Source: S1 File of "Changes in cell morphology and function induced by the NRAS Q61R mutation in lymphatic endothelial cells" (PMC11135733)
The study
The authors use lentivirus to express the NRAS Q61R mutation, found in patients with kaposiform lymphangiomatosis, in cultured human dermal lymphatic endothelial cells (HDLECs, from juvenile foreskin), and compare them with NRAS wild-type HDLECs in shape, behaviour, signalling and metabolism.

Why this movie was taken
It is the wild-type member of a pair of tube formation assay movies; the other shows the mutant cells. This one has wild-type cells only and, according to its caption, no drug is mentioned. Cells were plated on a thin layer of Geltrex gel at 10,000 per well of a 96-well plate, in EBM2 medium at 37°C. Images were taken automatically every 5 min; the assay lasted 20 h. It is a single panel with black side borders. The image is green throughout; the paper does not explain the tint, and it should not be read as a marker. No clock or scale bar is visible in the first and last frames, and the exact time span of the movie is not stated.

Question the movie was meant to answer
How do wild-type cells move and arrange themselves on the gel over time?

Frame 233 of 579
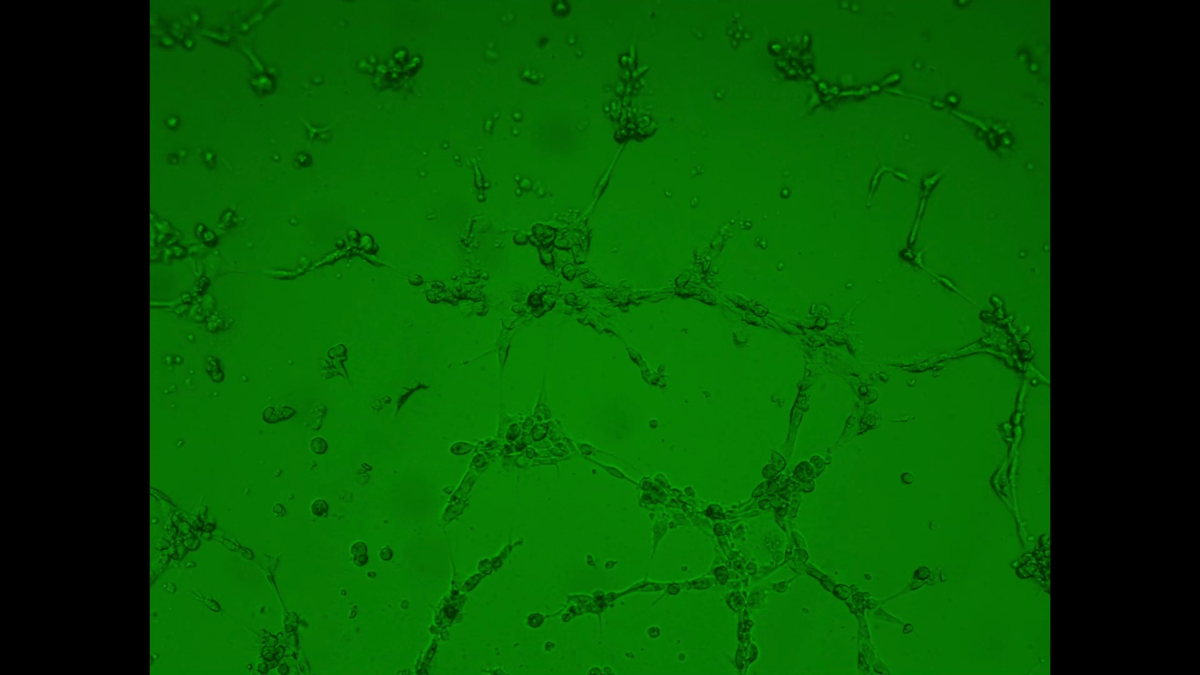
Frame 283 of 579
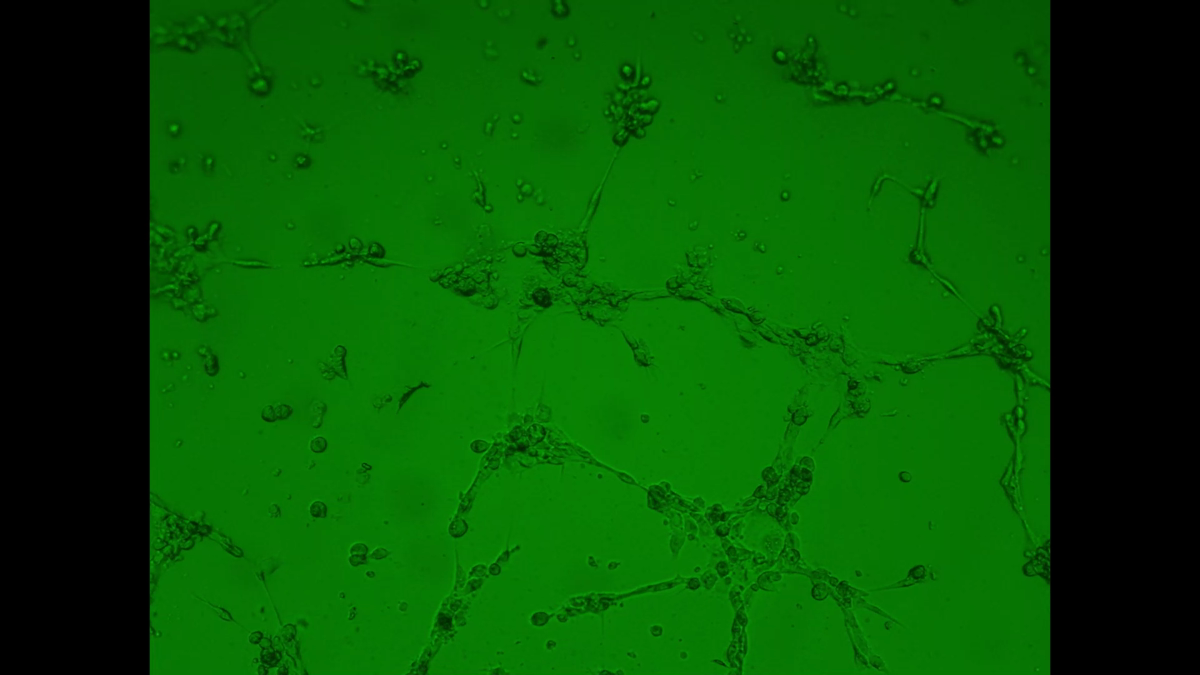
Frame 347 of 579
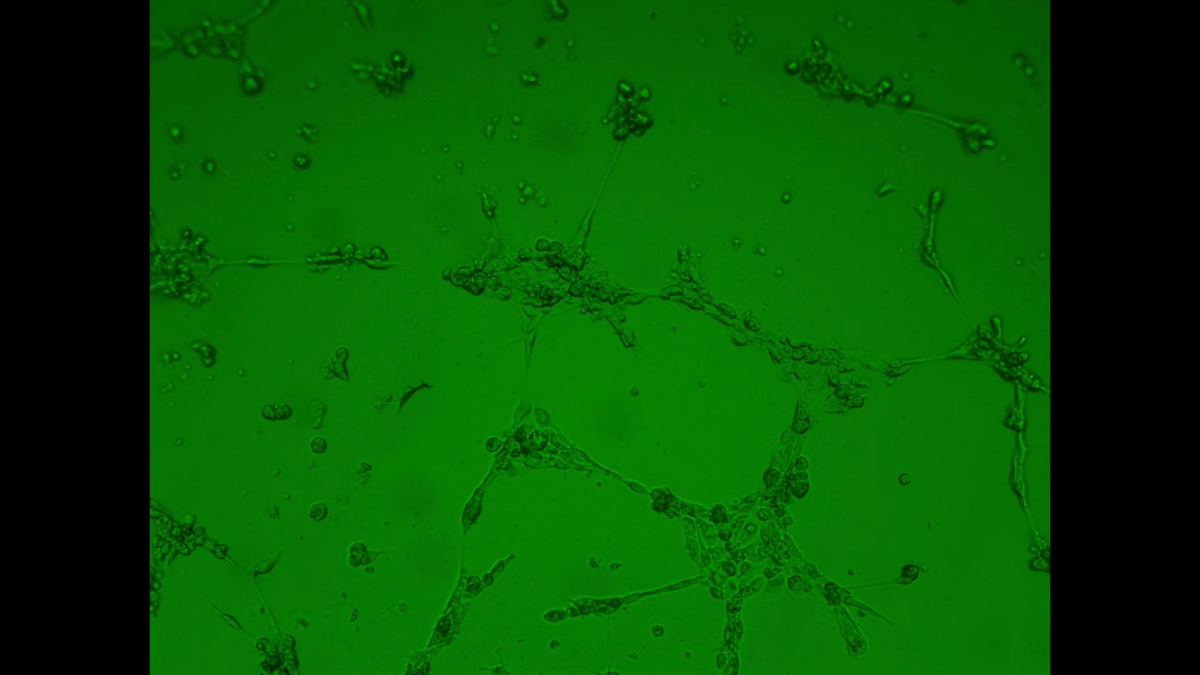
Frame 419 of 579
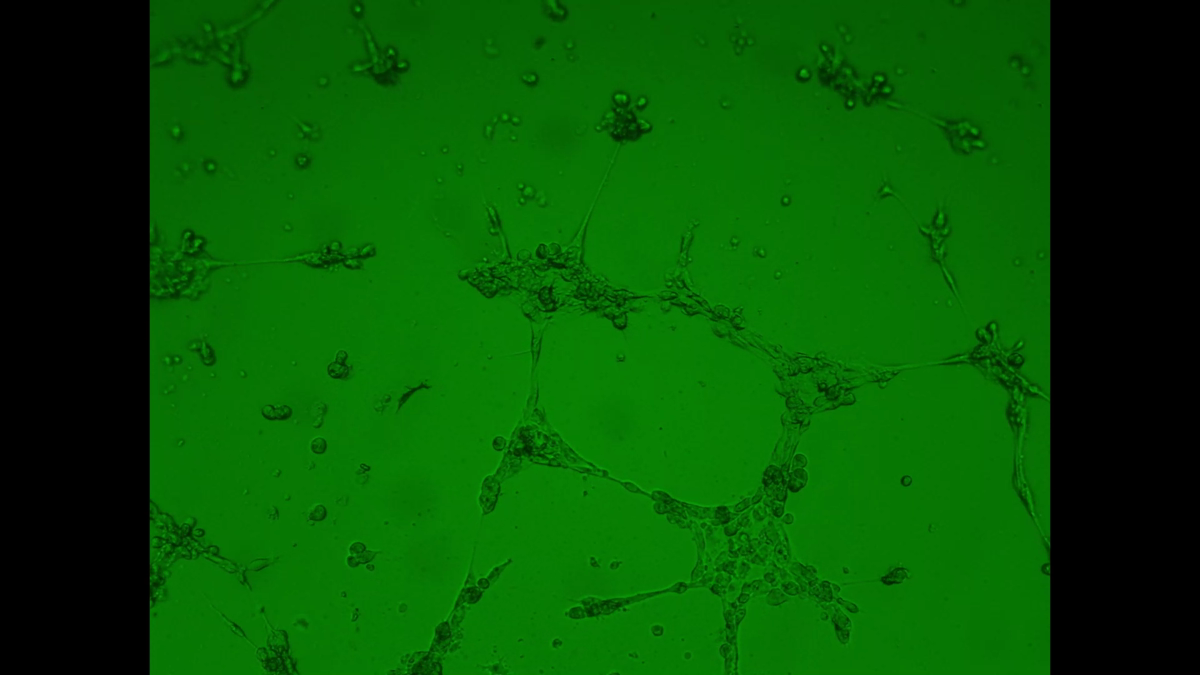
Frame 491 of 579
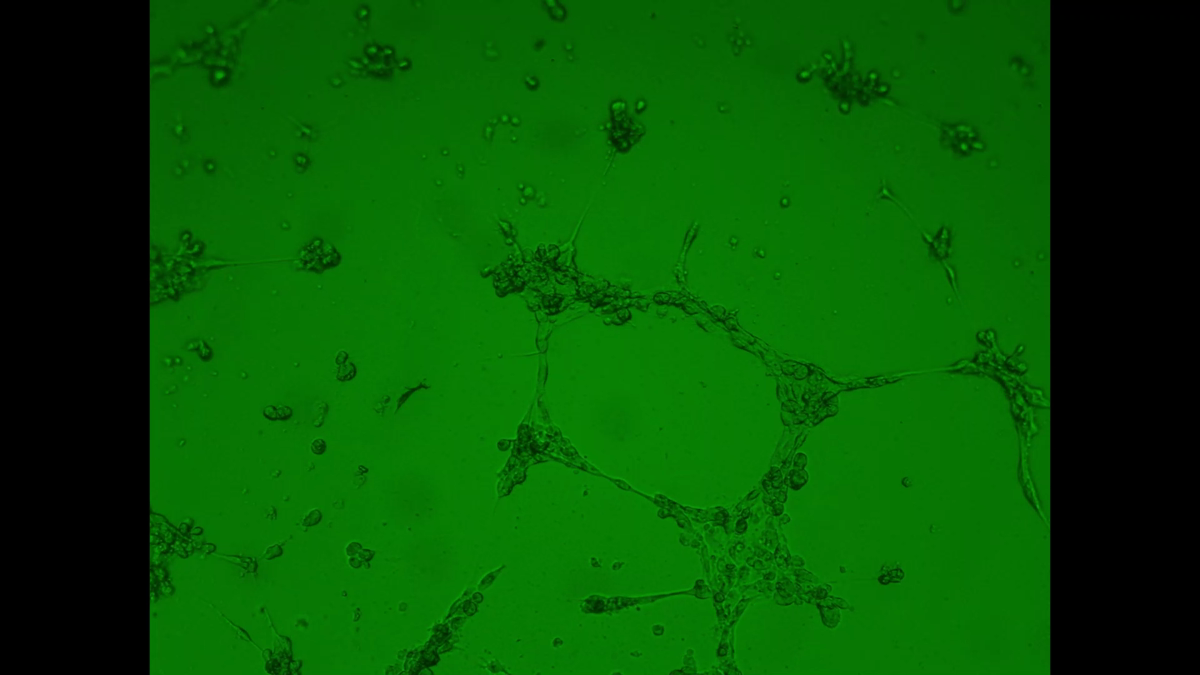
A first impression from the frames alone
A lone round body crosses the open loop toward the retracting spur after general gel drag has stopped. Seen: a small round body holds almost still in the middle of the loop up to about frame 231. It creeps until about frame 297, then moves steadily toward the upper cord through frames 330, 379, 412, 445 and 461, and is no longer a separate body in the open space by 491. It never visibly spreads or elongates. A small speck elsewhere in the loop looks nearly stationary, and the notes put the end of fibre and debris sliding at about frame 250, so uniform gel drag does not fit well. Its path leads to the hub's lower spur, which is shortening at the same time. Inference: a strand too fine to see could be towing it as the spur retracts, it could be migrating in an amoeboid way, or gel may still be drawn in locally just ahead of the spur. The notes treat such outliers as inactive and do not describe this transit.

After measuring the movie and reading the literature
Small round body glides across empty loop
In a culture of human lymphatic vessel cells, one small round body glided almost straight across an empty loop for about five hours and joined a cell cluster, while the specks on the gel nearby stayed still; what moved it is unknown.

The decisive tests, cutting a tether, labelling membrane, measuring height or viability, cannot be made on this movie, and the mutant movie is fluorescence and shows no loose bodies. What follows is one event in one loop.

Wild-type lymphatic endothelial cells gather into cords round a large open loop. In it lies a small round body, about half a cell wide, that is not seen to spread. It may be a dying cell or fragment (inference).

The motion is real. Until about frame 296 the body creeps at 0.2-0.6 px per 5-min image while a nearby speck slides at 0.4-0.5, which is residual gel drag. Then they part: the speck falls to 0.02-0.06 and the body rises to 1.4-1.6. In frames 296-482 it covers 95 px, straight and nearly ballistic, and joins the hub's lower edge. It is 1 of 78 tracked spots to move 90 px or more; the next moved 41 px, and 24 of 29 body-sized spots moved 10 px or less. Seven of 85 candidates were lost, and one of these, body-sized, vanished, so not every loose body is stationary. Three of 3 reliably tracked specks on the loop floor moved 2 px or less, so broad gel flow does not fit.

The suggested link to the retracting spur fails. The tip slows from 1.29 to 0.28 px per image while the body keeps pace; speed correlation is -0.15, and the body's heading stays steady while the direction to the tip swings away. Only in frames 296-329 do their speeds match.

A strand too faint to see remains possible. Fine filopodia reach part of the way, and one visible thread joins a rounded body to a node elsewhere. But no strand is seen here. Synthetic strands were detected in 14 of 19 images at 2 grey levels, 4 at 1 and 0 at 0.5, so only a fainter one could have been missed on the line to the tip; the line to the hub edge is too noisy to test. Measured filopodial angles do not point at the body, and its heading misses the hub centroid by 6-22 degrees. I therefore put reeling-in at 35%, passive drift or rolling at 30% and own migration at 25%.

The transit was not found in the paper's text passages, Figs 1-2 or reviewer files. Filopodia that retract and draw cells together are known. What is left is a single, well-measured movement of unknown cause.

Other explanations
1. Passive rolling, sliding or drift on deformed gel or in the medium (about 30%). For: it never spreads; its centre turns from dark to bright after about frame 395, a possible height change; one loose body-sized spot elsewhere vanished. Against: 24 of 29 tracked body-sized spots moved 10 px or less; straight, steady path. The height test is inconclusive because static bodies also look brighter higher in the field.
2. Own amoeboid or directed migration (about 25%). For: speed and heading are independent of the spur. Against: no protrusion or elongation seen, half a cell wide, nearly idle for 230 frames. Protrusions below resolution not excluded.
3. Narrow local gel flow ahead of the spur (about 7%). For: gel dragged specks and body until about frame 296. Against: 3 of 3 reliably tracked specks on the loop floor moved 2 px or less during the 95 px transit. A thin surface layer is not excluded.
4. Towing in step with the shortening spur tip, one of the first reader's three suggestions (about 3%). Against: speed, timing and heading. For: over frames 296-329 alone the two speeds match (1.34 and 1.29).
5. Tracking error, splice or drift (under 1%): speck A is stable to about 1 px from frame 362 and the kymograph is continuous.

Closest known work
Nearest opened: PMC13171883: in Capsaspora, contacting filopodia retract and pull cells into aggregates; it cites the same in animal development. Same: isolated cells drawn into a cluster. Differs: visible labelled filopodia, seconds not hours, a protist. Left as new here: only one hours-long transit of one body in a lymphatic tube assay, with no strand seen.
PMC3791455 (opened): macrophage filopodia hold surface-bound bacteria without pulling them in; cites Kress 2007 on filopodia pulling targets inward (not opened).
PMC6689027 (opened): filopodia pull attached beads by myosin IIA; free filopodia shrink at 28 nm/s on average. No scale bar here, so no rate comparison made.
PMC6834294 (opened): cells and Matrigel co-move and clusters break and retract; fits the early drag and the spur, not a body passing still specks.
PMC6327038 (opened): endothelial networks move matrix beads; passages read do not describe loose bodies.
PMC5712531 (abstract only): endothelial cells can engulf dying cells.

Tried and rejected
First automatic spur-tip tracker jumped to wrong objects, replaced by a local one that follows the spur's lower edge. Filopodial angle profile: negative. Tether averaging and line profiles: negative, sensitivity limit about 2 grey levels. Heading to the independently chosen hub centroid: misses by 6-22 degrees. Focus test: inconclusive. Mutant movie: unusable. The first centroid measure of the threaded body (28 px) was confounded by its shrinking area; replaced by a dark-mass centroid (34 px), which is still shape-dependent. No scale bar, so units are pixels.

